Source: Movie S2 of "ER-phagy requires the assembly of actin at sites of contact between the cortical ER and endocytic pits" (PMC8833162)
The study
The authors ask how pieces of the cortical endoplasmic reticulum (ER lying under the plasma membrane) are selected for autophagy in Saccharomyces cerevisiae, and test proteins of actin assembly, endocytic sites and ER-endocytic site contacts.

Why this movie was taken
To follow an ER protein and an actin marker together in living cells. Cells express Scs2-GFP (green), an integral ER membrane protein of the VAP family, and Abp1-mCherry (shown in magenta), an actin-binding protein of the cortical actin cytoskeleton. They lack Rtn1 (rtn1Δ), which makes the cortical ER collapse into a few large sheets with gaps between them. Cells had 3 h of rapamycin, which induces autophagy, before imaging. Spinning disk confocal; 54 frames per channel over 3 min (roughly 3.3 s apart), played at 2 frames per second. Panels, judged from their colours: green channel, magenta channel, merge. No scale bar or clock in the frames.

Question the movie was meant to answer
How do Scs2 and Abp1 signals behave over time, and what is their spatial relation to each other?

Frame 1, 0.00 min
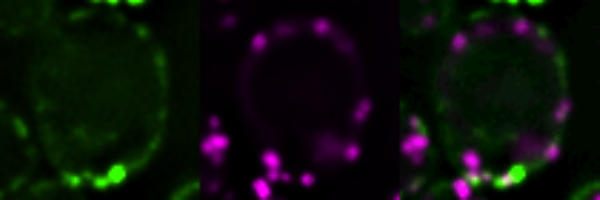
Budding yeast keeps much of its ER flattened against the plasma membrane, where Scs2, an integral ER protein of the VAP family, helps tether the two membranes. Endocytosis shares this cortex: at each site, branched actin assembles to drive the membrane inward, and Abp1 marks that phase, which in other yeast work typically lasts about 10-20 s. Scs2 is also known to take part in contacts between ER and endocytic sites. Rapamycin inhibits TORC1 and so induces autophagy, including ER-phagy; losing Rtn1 turns the cortical ER into sheets with gaps, making its edges easier to compare with actin sites.

Here the cortical ER is uneven: Scs2 runs along one flank, is sparse on the other, and concentrates in bright foci at one pole. Abp1 forms discrete patches around the cortex, so actin assembly is still active after 3 h of rapamycin. Several patches crowd near the Scs2-rich pole, though some may belong to a neighbouring cell. Most sit beside Scs2 or in its gaps; a few partly overlap it, including one abutting the brightest focus. The dark interior with a thin Abp1 rim is probably a large vacuole. One frame cannot distinguish lasting contact from chance proximity, or show that any focus is ER being selected for autophagy.

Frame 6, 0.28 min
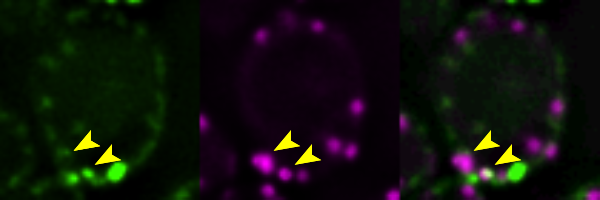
Endocytic actin is turning over at the Scs2-rich pole while the strongest ER focus stays put. Over about 17 s, one weak Abp1 patch there brightens as the Abp1 patch beside the brightest Scs2 focus fades, consistent with branched actin assembling at one site and disassembling at its neighbour. The brightening patch now coincides with a small Scs2 focus that has itself become more distinct, while Scs2 near the fading patch has weakened. This is the clearer of the two sites the authors mark. At the other, a strong Abp1 patch has only faint Scs2 beside it, so the two proteins need not accumulate together.

The paired rise could mean that actin assembly gathers or pulls on an ER edge. It could also mean that the optical section has begun to slide, because a neighbouring cell's ER at the opposite pole loses about half its signal in the same interval. ER capture for autophagy is not shown. Elsewhere, a diffuse Abp1 haze inside the cortex condenses into a distinct patch, probably an internalising site or one entering the focal plane.

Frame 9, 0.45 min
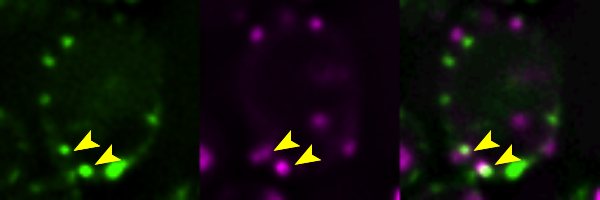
The optical section is sliding to another level of this cell, so a different stretch of its cortical ER comes into view within about 10 s. Scs2 now appears as separate foci on the sparse flank, while its continuous line on the opposite flank fades, leaving one distinct focus. At the same time the far flank shifts inward and a neighbouring cell's ER beyond the pole disappears, which remodelling inside this cell would not explain. Line and foci are therefore probably different levels of one ER, not sheets retracting.

At the left marked site, Abp1 declines as the faint Scs2 beside it becomes a clear focus; on the far flank, Scs2 likewise stands out where an Abp1 patch has just faded. A change of level could produce both exchanges, so neither establishes an order. At the right marked site both proteins stay bright and overlapping, slightly offset, so this association outlasts the slide. Two sparse-flank foci appear without an obvious Abp1 patch, so ER foci do not require actin.

Another Abp1 patch moves inward from the cortex, brightens, then dims without visible Scs2. It may be an actin-coated endocytic vesicle losing its coat, or a patch leaving the section. No Scs2 focus visibly detaches from the cortex.

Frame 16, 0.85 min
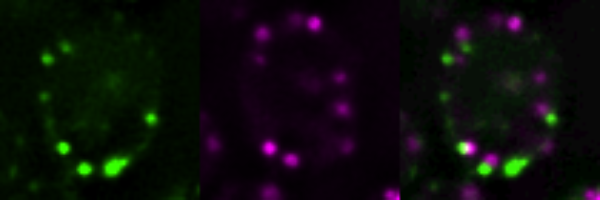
Endocytic actin is moving off the cortex while the ER it overlapped stays behind. At the right marked site, Abp1 overlaps Scs2 until about 0.68 min, then over roughly 10 s shifts inward and sideways; the Scs2 focus stays bright and nearly stationary. This probably reflects internalisation of an actin-coated endocytic structure, with no sign that the ER focus is pulled in with it. Abp1 has been bright here for at least 24 s, so assembly may be prolonged or successive patches may be merging.

At the left site, the fading two-part Abp1 signal resolves into one patch that strengthens over the established Scs2 focus, then sits slightly inward of it. Here the ER focus was already in view before the new actin burst, so actin can return beside a persisting ER focus.

The inward-moving patch noted earlier dims to a faint remnant by 0.57 min, but Abp1 haze then spreads from it back toward the far flank and brightens beside a strengthening Scs2 focus by 0.74 min. It may be one structure returning, which would not fit a vesicle simply losing its coat. A second Abp1 patch appears farther along that flank. Repeated proximity suggests association, but does not show ER capture.

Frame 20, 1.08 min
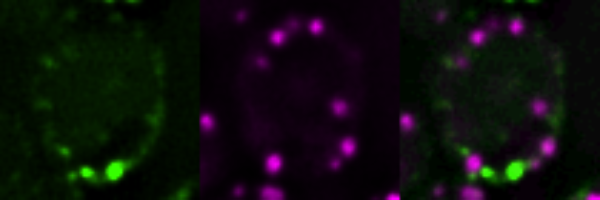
Endocytic actin is regrouping in the gap between two cortical ER foci. At the left site Abp1 overlaps Scs2 through 0.91 min; one frame later, a single elongated Abp1 patch lies between that focus and its neighbour, briefly overlapping the neighbour, then rounds up and brightens in the gap. The two actin patches may have merged, or one disassembled as another assembled. Both Scs2 foci stay nearly in place, so ER again does not follow the actin.

On the far flank, an Abp1 patch stretches inward and rounds up away from its Scs2 focus, probably internalising. Below it Abp1 strengthens steadily, and a small patch appears at the tip of the ER extension from the brightest focus.

Between 1.02 and 1.08 min, Scs2 foci dim on both flanks while a continuous line returns on the far flank. The neighbouring cell's ER reappears in the same step and the far flank moves back out, so the optical section has slipped back toward its starting level. The lines and foci are best read as different levels of one cortical ER, not as sheets retracting and spreading within seconds.

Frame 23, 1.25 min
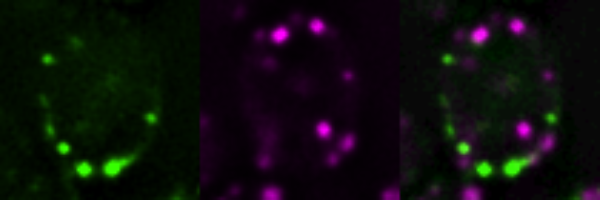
Actin disassembles in the gap between two cortical ER foci, which outlast it. At the left site, Abp1 stays strong in the gap through 1.19 min, then drops sharply within one frame. Its roughly 15 s there is close to the 18 s measured for Abp1-RFP patches in other yeast (PMC4114835). The Scs2 foci on either side round up and sharpen, as do others on both flanks, but the far-flank line and the neighbouring cell's ER fade in step. The optical section has therefore slid forward again, and the sharpening does not show ER gathering around actin.

At the right site, the tapering extension of the brightest Scs2 focus reaches the small Abp1 patch, overlapping it by 1.25 min as that patch weakens. A similar extension was already visible before the section slipped, so the ER tip may simply lie beside this actin; growth toward it is not shown.

On the far flank, Abp1 nearly fades, then a bright patch lies deeper inside, either the same endocytic structure or another entering focus; the nearby Scs2 focus stays cortical.

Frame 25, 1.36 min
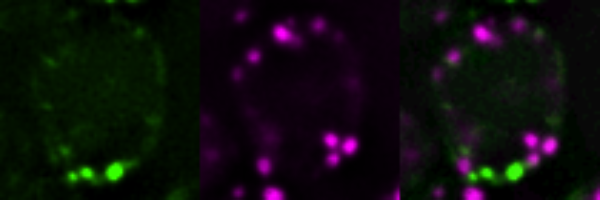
Abp1 is strong again beside cortical ER at both marked sites, but the optical section is slipping back toward its starting level at the same time. The neighbouring cell's ER reappears, Scs2 foci dim along both flanks and a faint line returns on the far one. At the left site, Abp1 recovers over about 7 s after its collapse, probably a new endocytic site, though the slip may contribute. The Scs2 focus above it fades while a small focus sharpens below it, beside the persisting neighbour. A focus sat in that same place during the first half minute, so this is most likely ER from the earlier level coming back into view, not ER redistributing around the actin.

At the right site, the Abp1 patch at the ER tip strengthens instead of continuing to fade, while the Scs2 extension thins and shortens; the main focus stays put. The extension's loss may also reflect the change of level, so it cannot tell whether actin holds this edge. The deeper Abp1 patch moves back toward the cortex, joining two others in a cluster, which does not fit simple internalisation unless different patches are in view.

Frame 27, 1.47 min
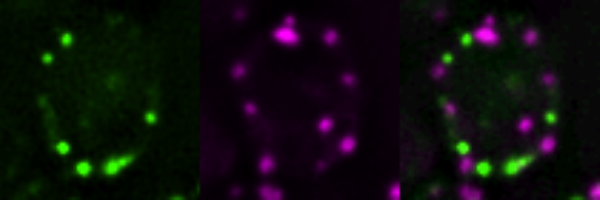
The optical section moves back to the level with compact cortical ER foci, within two frames: Scs2 sharpens on both flanks as the far-flank line and the neighbouring cell's ER vanish. On the sparse flank, Abp1 overlaps faint Scs2, weakens as Scs2 strengthens, and is gone by 1.47 min, leaving a bright focus. That focus stood in nearly the same place before the slip, so it has probably come back into view, not formed as actin disassembled. The same holds for the focus that reappears beside a large Abp1 patch. Because that patch, and Abp1 in the gap at the left site, stay strong across the change, actin there is clearly present at both times.

At the right site, Abp1 at the ER tip drops sharply within one frame while the Scs2 extension fills out and the main focus becomes less rounded; a weak Abp1 patch then overlaps the extension. ER could be spreading along the cortex, but the change of level alone could give this shape. The deeper patch moves inward again after dimming and recovering.

At the left site, Scs2 sharpens on both sides of persisting Abp1, while the small focus that had returned disappears again, as it did earlier whenever this level was in view.

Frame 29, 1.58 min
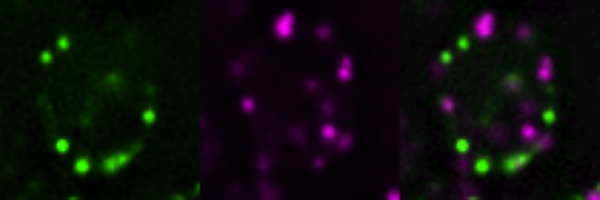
Endocytic actin is turning over quickly while the cortical ER foci hold nearly still. At the left site, Abp1 in the gap fades over about 7 s, ending this second actin episode, yet the Scs2 foci on both sides keep their size and brightness. At the opposite pole, the large two-part Abp1 patch reshapes into one compact patch and pulls clear of the neighbouring Scs2 focus, which is left behind. On the far flank, Abp1 strengthens into a paired patch. Because Abp1 rises and falls at different sites while the foci stay sharp and the section holds its level, this is mostly real turnover, and established ER foci do not need continuing nearby actin.

At the right site, weak Abp1 still overlaps the ER extension, whose thin tip reaches farther toward a fading cortical patch. The deeper patch stays bright and shifts back toward the cortex, again arguing against simple internalisation. Faint Abp1 also overlaps dim Scs2 well inside the cell; both have strengthened since the section changed level, so this is probably cortex above or below it. ER uptake is not shown.

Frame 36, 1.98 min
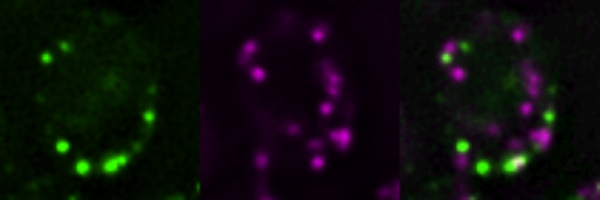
Cortical ER at the pole opposite the Scs2-rich one is shifting while nearby actin disassembles. By 1.64 min the Scs2 focus beside the large Abp1 patch moves toward it, then blurs and dims at 1.81 min as that patch dissolves. It drifts back by 1.87 min, and ends dimmer. Its nearest neighbour and the foci at the Scs2-rich pole barely move, so a whole-cell focal shift is unlikely. Not every focus holds still, then: actin may have tugged this one, though independent ER motion is possible.

Two new Abp1 patches assemble around the neighbouring focus, one partly overlapping it by 1.98 min, so actin arrives at ER already gathered there. Inside the cell, Abp1 over the dim Scs2 strengthens to 1.70 min and is gone by about 1.87 min, while the Scs2 partly dims but remains. That is again an actin patch passing through its lifetime beside longer-lived ER.

At the right site, Abp1 strengthens over the ER extension as it compacts into lobes and its thin tip recedes. The deeper patch merges with its cortical neighbour, further weakening internalisation. No ER focus leaves the cortex.

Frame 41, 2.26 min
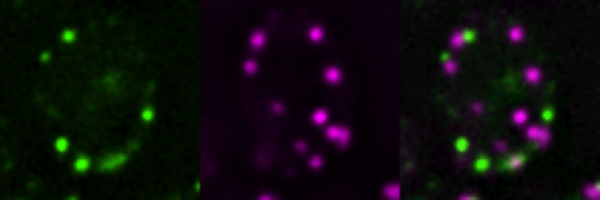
One cortical ER focus at the pole opposite the Scs2-rich one is shifting again, this time into a place actin has just occupied. A faint Abp1 patch appears beyond this focus at 2.09 min and brightens by 2.15 min. One frame later Scs2 sits there, brighter, as Abp1 is reduced to a faint patch farther along. Its neighbour stays put but dims, so this is not whole-cell drift. Actin may have pulled the ER or cleared the way, but the focus also made a brief excursion at 2.04 min, so independent ER motion is possible.

At the left site, an Abp1 patch moves outward from deeper in the cell, touches the upper Scs2 focus, then fades within about 10 s; both foci hold still. At the right site, Scs2 dims and spreads into a bar while Abp1 persists, weakening the earlier link between actin and ER compaction. On the far flank, diffuse Abp1 condenses into a bright patch without a nearby Scs2 focus.

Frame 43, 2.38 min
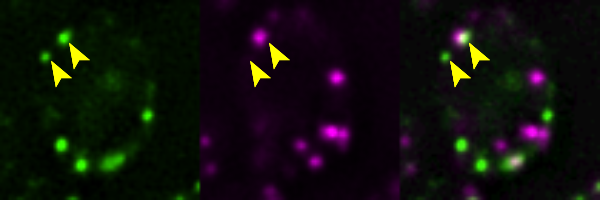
Cortical ER and endocytic actin converge at one of the two newly marked foci, opposite the Scs2-rich pole, while the other loses its actin. At the upper focus, the Abp1 patch stretches toward Scs2 at 2.32 min as the focus elongates and edges away. By 2.38 min, Abp1 has rounded up and Scs2 has swung back to overlap it. The neighbouring focus and those at the Scs2-rich pole stay in place, so this movement is local. An ER-endocytic contact transmitting actin force could explain it, but the earlier step away makes independent ER motion possible.

At the lower focus, Abp1 disappears within one frame, yet Scs2 neither moves nor spreads, so actin disassembly there does not release or remodel the ER.

Elsewhere at this pole, a bright Abp1 patch away from both foci shifts outward as it fades within about 7 s. Beside the far flank, the deeper patch dims while approaching the cortical cluster, becoming indistinguishable from it. The ER bar at the right site keeps its overlapping Abp1 with little change. No ER focus leaves the cortex.

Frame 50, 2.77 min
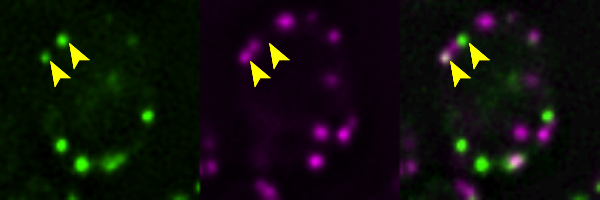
Endocytic actin shifts from one marked cortical ER focus to its neighbour, and the ER hardly responds. Abp1 overlapping the upper focus fades over about 7 s, while a weak Abp1 patch assembles over the lower focus from 2.43 min. It brightens at 2.66 min, extends toward the upper focus and is two-part by 2.77 min, probably two adjacent sites. Both Scs2 foci stay nearly in place, which weakens my idea that actin force routinely moves the ER. A stable ER focus may instead be a place where endocytic sites recur, though chance is not excluded.

Beside the far flank, two inner Abp1 patches join a brighter one by 2.66 min, and the merged patch dims sharply at 2.77 min. Actin-coated vesicles meeting and then losing actin could explain this, without visible Scs2 among them.

At the right site, Abp1 persists over the ER bar, which becomes slightly lobed. New Abp1 patches appear at the opposite pole, one meeting faint Scs2. No ER focus leaves the cortex.

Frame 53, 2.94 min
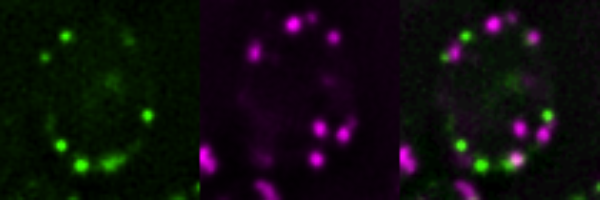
Endocytic actin leaves the lower marked ER focus while the ER stays on the cortex. The inner half of the two-part Abp1 patch vanishes by 2.83 min, supporting two separate sites. The other half overlaps Scs2 through 2.89 min, and one frame later a brighter, elongated Abp1 patch lies inward, in the gap between the two foci. Either the actin-coated structure internalised or a new site assembled there. The lower focus stays still, but the upper one edges inward at 2.89 min and then jumps back outward along the cortex, widening the gap as the new Abp1 patch appears in it. Actin could have displaced it, but this focus is the most mobile in the cell and has also moved without such a patch.

Beside the far flank, a bright inner Abp1 patch disappears at 2.83 min and returns almost in place at 2.89 min. That is probably movement out of focus and back, so some one-frame Abp1 losses I called disassembly may be the same. A fainter patch farther along fades more gradually.

Abp1 still overlaps the ER bar at the right site, longer than one typical patch lifetime, suggesting recurrent or clustered sites. Overall, mobile Abp1 repeatedly meets longer-lived Scs2 foci, which fits ER-endocytic contact, but no ER capture for autophagy is visible.

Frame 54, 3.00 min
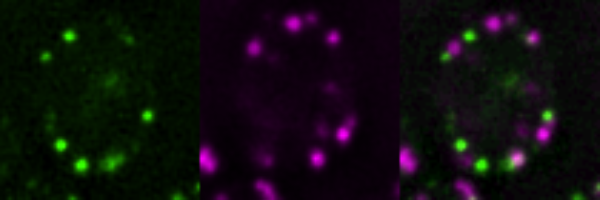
Endocytic actin drops sharply at one site in the last frame step, while its neighbours and the cortical ER stay largely in place. The inner Abp1 patch beside the far flank falls from bright to a faint remnant within about 3 s, with no visible Scs2 focus on it. Abp1 in the cortical patch next to it stays strong, so the loss is local. It could be actin disassembling from an internalised vesicle, but this patch vanished and returned moments ago, so it may only have left focus again.

Between the two marked foci at the opposite pole, the Abp1 patch rounds up and shifts slightly, still touching the lower Scs2 focus. The upper focus edges away along the cortex, a step no larger than its earlier excursions. At the right site the ER bar looks a little more compact under persistent Abp1. The movie ends with repeated ER-actin proximity, but no ER focus seen leaving the cortex.

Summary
In budding yeast, Scs2 resides in the ER and helps hold it against the plasma membrane, while endocytic sites at the same cortex assemble Abp1-coated branched actin and dismantle it within tens of seconds. After 3 h of rapamycin this actin was still turning over. At 0.00 min cortical Scs2 formed patchy lines plus bright foci at one pole. By 0.45 min separate foci predominated; lines partly returned around 1.08 and 1.36 min, and foci again from 1.47 min. A neighbouring cell's ER vanished and reappeared in step, so these switches are mainly changes of optical level, not ER gathering. From 1.47 min the level was steady and most foci stayed nearly in place to 3.00 min. Abp1 patches appeared, faded, shifted and merged around them: actin overlapped and then left a focus at the Scs2-rich pole (0.68-0.85 min), occupied a gap between two foci (0.96-1.58 min, in two episodes), and visited two foci at the opposite pole (2.09-3.00 min). One of those foci was far more mobile than the rest and shifted locally beside changing actin (1.64-1.87, 2.15-2.38 and 2.89-2.94 min). No ER focus visibly left the cortex.

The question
The movie answers partly. It clearly shows different dynamics: Scs2 foci are long-lived and mostly stationary, whereas most Abp1 patches are brief and mobile. Their relation is repeated adjacency with partial, usually transient overlap, shown at 0.28-0.68, 2.38, 2.77-2.89 and 3.00 min. It is not obligatory: at 1.47 min several Scs2 foci lack overlapping Abp1, and many Abp1 patches lack Scs2. Over the movie, about 20% of Scs2 foci lie within half a patch width of Abp1, against 8% if the foci are rotated around the cell. Without one ER bar that Abp1 covers throughout the second half, this falls to 14%, within the range chance gives. The movie cannot establish which protein comes first. This fits intermittent ER-endocytic contact, but one crowded cell in one optical plane cannot exclude chance proximity or show that actin moves the ER. Neither capture nor autophagic delivery is visible, and there is no untreated or contact-mutant comparison.

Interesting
1. Abp1 persists over the ER bar without a gap from about 1.47 to 3.00 min, some 90 s, against about 18 s for Abp1-RFP patches elsewhere (PMC4114835). It strengthens while Scs2 there dims. The ER may mark a place where endocytic sites recur, sites may simply cluster there, or actin may be stalled. I am sure of the persistence, unsure of its cause. Faster imaging with an early coat marker such as Sla1, compared with randomised positions and contact mutants, would test it.

2. One Scs2 focus opposite the Scs2-rich pole repeatedly jumps beside changing Abp1 patches while its neighbour hardly moves. Actin force through a contact could move it, or it could be loosely tethered ER moving by itself. I am fairly sure the motion is local. Tracking such foci with and without latrunculin, and in contact mutants, would separate these.

3. A faint Scs2 signal persists inside the cell (1.47, 2.38, 3.00 min). It strengthens when the optical level changes, and Abp1 briefly joins it around 1.70 min, so cortex above or below the section is likely; nuclear-envelope ER is possible and vacuolar ER only weakly supported. Fast z-stacks with nuclear-envelope and vacuole markers, plus *atg* mutants, would distinguish these.

